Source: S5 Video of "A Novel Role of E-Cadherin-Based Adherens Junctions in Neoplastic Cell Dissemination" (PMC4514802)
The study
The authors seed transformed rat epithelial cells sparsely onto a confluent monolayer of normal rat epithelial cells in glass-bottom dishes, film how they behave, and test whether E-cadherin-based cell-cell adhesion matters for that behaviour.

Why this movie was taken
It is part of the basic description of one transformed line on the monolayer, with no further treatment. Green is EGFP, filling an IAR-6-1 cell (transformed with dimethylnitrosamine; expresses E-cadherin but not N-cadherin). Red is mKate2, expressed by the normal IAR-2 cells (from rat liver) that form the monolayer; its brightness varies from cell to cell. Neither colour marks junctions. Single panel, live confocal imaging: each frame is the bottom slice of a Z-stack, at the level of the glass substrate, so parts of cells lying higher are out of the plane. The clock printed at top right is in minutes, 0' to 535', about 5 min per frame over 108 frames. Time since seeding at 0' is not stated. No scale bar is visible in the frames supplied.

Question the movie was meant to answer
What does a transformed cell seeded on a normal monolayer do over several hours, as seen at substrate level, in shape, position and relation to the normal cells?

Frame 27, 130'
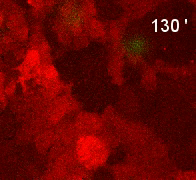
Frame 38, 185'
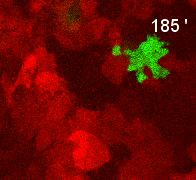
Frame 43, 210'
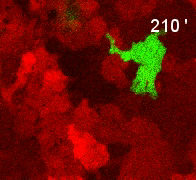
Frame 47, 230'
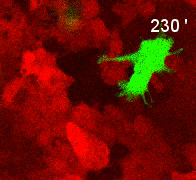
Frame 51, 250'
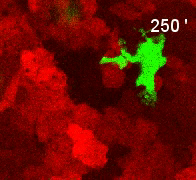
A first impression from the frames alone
Entry looks like a two-step switch: thin processes at the glass, signal dims, then bulk EGFP arrives within one 5 min interval. Seen: a compact EGFP disc at 150' puts out one-sided processes at 160' to 165', becomes a dim branching pattern at 170' to 180', then a strong, flat, lobed, sharply bordered area by 185', with no matching mKate2 jump. Known: cells crossing other cell layers often send thin protrusions ahead of the body. Inference: the processes find and grip the glass first, and body descent then proceeds abruptly, as if a resisting junction or cortex yields. The dim interval before the jump is unexpected for smooth sinking.

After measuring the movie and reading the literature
Transformed cell enters thin-foot first, then fills in
In one movie, a transformed cell on a normal cell sheet spread thin, dim feet over the glass for about 20 minutes before they filled with cell material in under 5 minutes, an order of events the paper already shows; dimming was not special to this moment, because the cell's signal at the glass had already risen and faded three times.

A transformed rat epithelial cell on a sheet of normal cells is filmed at the level of the glass. The first reader saw entry in two steps: thin processes with a fading signal, then a sudden flood of EGFP. For this one cell the pixels agree. A compact disc at 150-155' sends out a process at 160', several by 165', is a dim branched figure at 170-180', and is bright and lobed at 185'. Total green goes from 86k to 202k in the last interval, the largest step in the movie, while red brightness, sharpness and position hardly change, so a focus jump is unlikely.

What jumps is mainly brightness. At low thresholds the footprint grows only 1.2-1.3-fold at the step while brightness within it rises 2.7-fold. The foot was largely laid out and then filled, with the caveat that blur from the body above inflates the earlier area. Descent of the body at 185' is not seen. In the S6 cross-section a thin foot lies beneath a body that sinks over roughly an hour.

The combination does not repeat. Of three filmed entries, two show a thin process first (S5, S6), two an abrupt rise (S5, S7), and only this one shows both. S6 fills mostly in small steps; S7 arrives abruptly without thin processes first. One dominant-negative cell (S10, Fig 6B) never enters. That processes grip the glass, or that a junction yields at 185', is untested: the movie has no marker for either, and the processes were at the glass more than 20 minutes before the jump.

The dimming called unexpected has precedents. The disc faded three times before, more deeply, with bright phases near 10', 50', 105' and 155'. Red within the disc falls as green rises, which fits an underside moving in and out of the plane. A rhythm near 53 min beats simple noise models, but the test was chosen after seeing the data, covers under four cycles of one cell, and S7 shows no such rhythm. Squirming or slight focus cycling remains possible.

The paper already has the main sequence: Fig 4A prints 145', 175', 180' and 185' and describes pseudopod, spreading, then the whole cell. Uveal melanoma cells entering endothelium follow the same order, with transient probing. The finding is real and ordinary; only the possible slow rhythm is left over, with low confidence.

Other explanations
1. A junction or cortex yields at 185' and releases the body (first reader): about 15%. For: abruptness here and in S7, where the authors mark a junction breach. Against: processes lie at the glass 20-25 min earlier; 1 of 3 entries (S6) is mostly gradual; no marker here.
2. Focus or stage step at 180-185': about 6%. For: second green cell +1.7, slow red rise after 195'. Against: red mean, sharpness and position steady; outline changes, including a new left process.
3. Smooth sinking: about 4%. Against: processes first, non-monotonic signal.
For the pre-entry swings separately: focus cycling about 20%. Against: second green cell r = -0.05, surrounding red r = -0.01, whole-field red r = 0.07. For: mid-scale red texture r = -0.36 (-0.42 at one and two frames' lag); second green cell r = 0.27 at two frames' lag; its sensitivity to focus is unknown. Squirming or rotation of a rounded cell in its pit: quite possible and untested. Red inside the disc is r = -0.97 with green; this fits displaced normal cytoplasm, but a display effect at larger scale is not fully excluded (pixel noise correlates positively, for an unknown reason).

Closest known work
PMC4514802 (source, opened): same movie, same order; lacks the time curve and earlier swings.
PMC4266671 (opened), nearest outside: uveal melanoma cells on endothelium put transient F-actin-rich protrusions under the sheet, touch the substrate through a small opening, then the opening widens and the cell flattens. Same sequence and transient probing; differs in cell types and in no abrupt fill or 50 min rhythm in the passages read.
PMC8218694 (opened): B16 melanoma, protrusion through junctions, stable sub-endothelial pseudopod, then nucleus.
PMC4183660 (opened): MDA-MB-231 incorporation takes 40-60 min, A375 about 15 min.
PMC7065877 (opened): invadopodia push in cycles of about 43 s and 7 min.
Left as new: only the possible slow rhythm before entry, in one cell.

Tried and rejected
Focus or stage step at 180-185'. Saturation hiding a gradual rise. Pixel-wise colour compositing. Dimming as unique to entry (three earlier, deeper falls). Rhythm in S3 and S7: not found. The S10 lower-edge and lower-band measures were noisy or background-dominated and not used. Threshold dependence of the footprint: area is only nearly steady at low thresholds. The second green cell shows no 50 min peak in autocorrelation.

